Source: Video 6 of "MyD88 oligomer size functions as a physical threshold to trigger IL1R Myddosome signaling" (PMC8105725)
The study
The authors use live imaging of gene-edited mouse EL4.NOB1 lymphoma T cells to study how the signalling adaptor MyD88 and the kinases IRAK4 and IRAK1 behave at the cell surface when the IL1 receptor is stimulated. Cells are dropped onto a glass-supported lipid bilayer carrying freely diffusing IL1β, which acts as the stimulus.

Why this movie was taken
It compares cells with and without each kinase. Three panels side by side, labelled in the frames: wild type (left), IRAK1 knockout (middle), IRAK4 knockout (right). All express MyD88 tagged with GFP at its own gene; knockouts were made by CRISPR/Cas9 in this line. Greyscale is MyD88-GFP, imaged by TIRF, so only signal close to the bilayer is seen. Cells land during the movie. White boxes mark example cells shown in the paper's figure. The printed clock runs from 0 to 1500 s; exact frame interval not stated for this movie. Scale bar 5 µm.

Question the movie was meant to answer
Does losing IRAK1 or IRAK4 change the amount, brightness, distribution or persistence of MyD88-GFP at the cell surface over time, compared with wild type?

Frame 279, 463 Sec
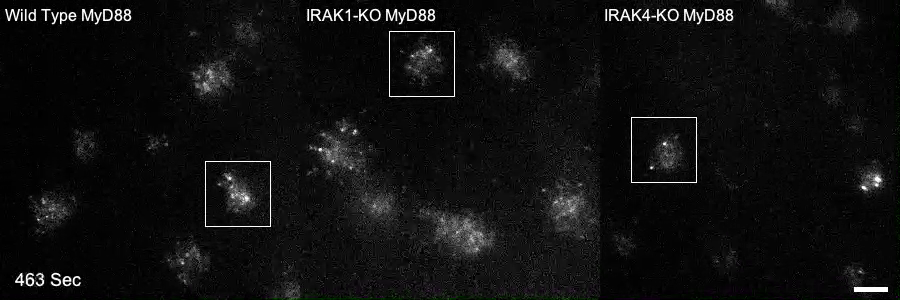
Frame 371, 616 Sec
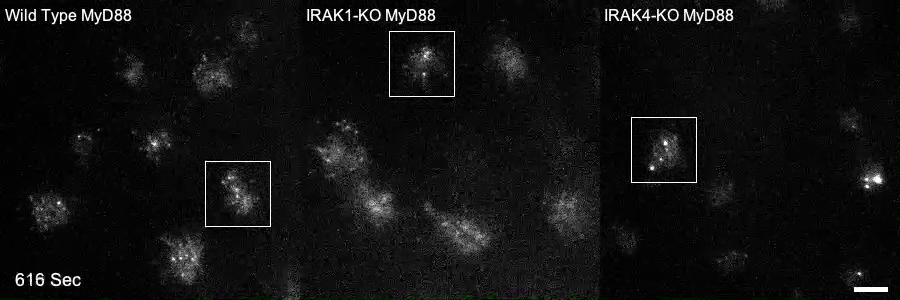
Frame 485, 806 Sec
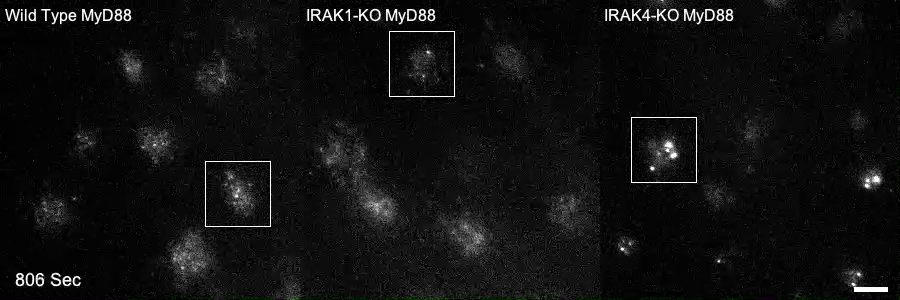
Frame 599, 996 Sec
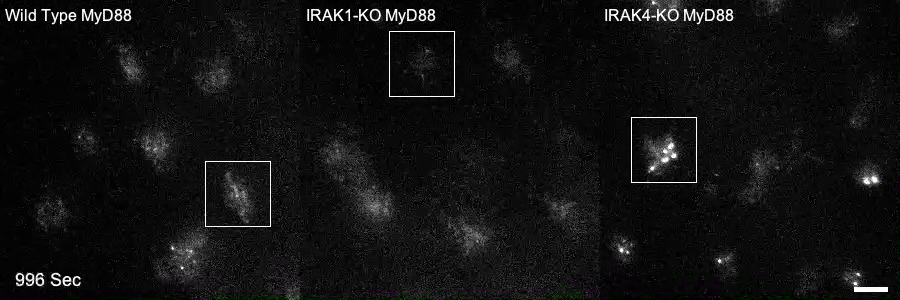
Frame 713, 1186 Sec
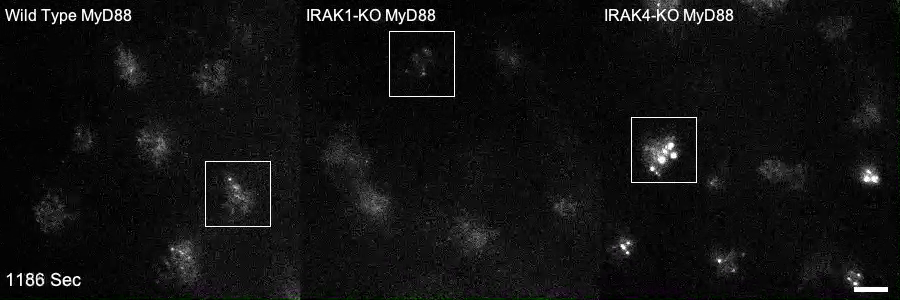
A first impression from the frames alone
Late burst of MyD88 assembly after about ten minutes with only a few puncta. The frames show this cell in contact from the start, holding two main puncta and a few dim ones until about 680 s. Several bright bodies then appear close together between about 713 and 806 s. Steady MyD88 addition to uncapped oligomers predicts gradual brightening, not a lag followed by a burst that is local and near an existing assembly. Inference: an existing assembly may seed new ones (secondary nucleation or breakage), or receptors and IL1β delivered there may cross a local threshold. MyD88 death domains are known to form filaments in vitro, so seeded growth is plausible. A simple approach of existing assemblies is less likely because new spots appear within the footprint, but assemblies rising from outside the TIRF zone are not excluded.

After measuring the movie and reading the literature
Late, staggered MyD88 clusters; seeding not supported
One T cell lacking IRAK4 does add bright MyD88 clusters on one side after about twelve minutes, but they brighten over about 100 seconds from dim spots, and across five such cells new dim spots start no nearer to existing clusters than chance, so seeding by old clusters is not supported, though its cause was not tested.

IL1b is not imaged here, so what caused the late clusters is untested, and the event is one group in one cell.

When a cell lacking IRAK4 touches the IL1b bilayer, MyD88 spots that stabilise keep growing. The first reader saw a quiet spell and then a local burst near an existing assembly, and proposed that old assemblies seed new ones.

The late increase is real. Puncta signal is flat from about 130 to 530 s, then rises in two steps, the second at 680-806 s supplied mostly by the right side of the footprint. A bright neighbour is flat at that time, so focus or gain is not the reason.

"Lag, then burst" overstates it. Growth resumes near 550 s on the opposite side, and the right-hand group follows last. Spot number does not jump. The right-hand bodies start dim and brighten over about 100 s, and display clipping makes them seem to switch on.

Seeding predicts that new bodies start close to old ones. Among 15 dim births in five IRAK4-knockout cells, 3 were nearer than the median random footprint point; simulated nearby births are detected easily. This argues against seeding as a general rule in those five cells. It is weak for this event, which has only one to three births. Four tracks that were already bright when first detected do lie near other bodies. They probably reflect merging and splitting, but breakage, or any pieces within 0.4 um, cannot be excluded.

A simpler reading is independent nucleation on gathered ligand, then uncapped growth and merging. In wild type, the paper's Fig. 2C includes a site where MyD88 stays low for about 280 s and surges as IL1b rises. In Video 1, IL1b leads at five of six sites, although the whole-cell difference is only about 20 s. Retraction may also have swept spots together, but the dim spots present beforehand held 4.7k while the right group gained 8.0k.

Fig. 6C appears to plot this cell's lower-left body unclipped, with a similar lag and climb. The paper reports super-oligomer growth, coalescence and fission. A sister paper describes Myddosome clustering. What is left as new is only the staggered births and the negative proximity test.

One lead remains: four of five bright knockout cells reach half-maximum 630-813 s after landing, against 16-306 s in 10 of 11 cells of the other genotypes. The measure is biased late for traces that keep growing, and two dim knockout cells show no delay.

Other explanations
1. Secondary nucleation or breakage (about 12%). Against: 3 of 15 dim births nearer than the random median. For, and not excluded: all 4 tracks already bright at first detection (box 820 and 883 s; R 1270 and 1326 s) lie nearer than the median (0.17, 0.36, 0.18, 0.44); they fit merge/split re-detection, but also true breakage. The top body elongates and splits at 723-750 s. In an earlier overlapping window the old-pair signal fell from 7.1k to 4.7k as the right group rose, but with disjoint regions it only goes from 7.3k to 6.5k. Pieces closer than 0.4 um are invisible to the test, and only 1-3 births belong to this event.
2. Sweeping and coalescence of dim spots by edge retraction (about 18%, may contribute). For: the right edge of diffuse signal moves inward between 400 and 700 s. Against as sole cause: all right-hand and unassigned spots held 4.7k before, yet the right group gained 8.0k and the unassigned remainder also rose from 3.1k to 4.4k; clipping makes the gain a lower bound, but out-of-TIRF material is not counted.
3. Ready-made bodies entering the TIRF zone (about 7%). Against: gradual brightening while the other bodies hold. No z view, so untested.
4. Focus, gain or splice (about 3%). Against: neighbour flat, no duplicates. Clipping exaggerates abruptness.

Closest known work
PMC8105725 (source, opened) is nearest: same cell, unchecked oligomer growth in IRAK4-KO, IL1b preceding MyD88, coalescence and fission. Left as new: only the staggered births of new bodies in IRAK4-KO cells and the negative proximity test. PMC10561168 (opened): MyD88-GFP puncta move, coalesce and sometimes split on IL1 bilayers; no IRAK4-KO result in the passages read. PMC7054835 (opened): MyD88 death-domain filaments proposed to grow from a dimer seed in vitro; not secondary seeding in cells. PMC6166714 (opened): IRAK4 kinase inhibition stabilises Myddosomes in macrophages; biochemistry, not knockout imaging. PMC13687090 (opened): IRAK4 kinase activity acts after MyD88 assembly; no birth-time data in the passages read. PMC11168745 (abstract only): delayed Myddosomes with amyloid-beta at TLR4; different receptor and cause.

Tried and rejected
Proximity test, first version (21 births in 5 cells, mean 0.56, p=0.69) included probable re-detections; repeated without them at three thresholds. A combined rerun returned no output and was split into checks. Disjoint-region mass balance replaced overlapping windows. Field-wide focus/gain rejected; count jump absent; drain from the diffuse layer not seen. WT box, IRAK1 box and LR windows in a check carried offsets from box lines or scale bar; trimmed and baseline-subtracted in a check.

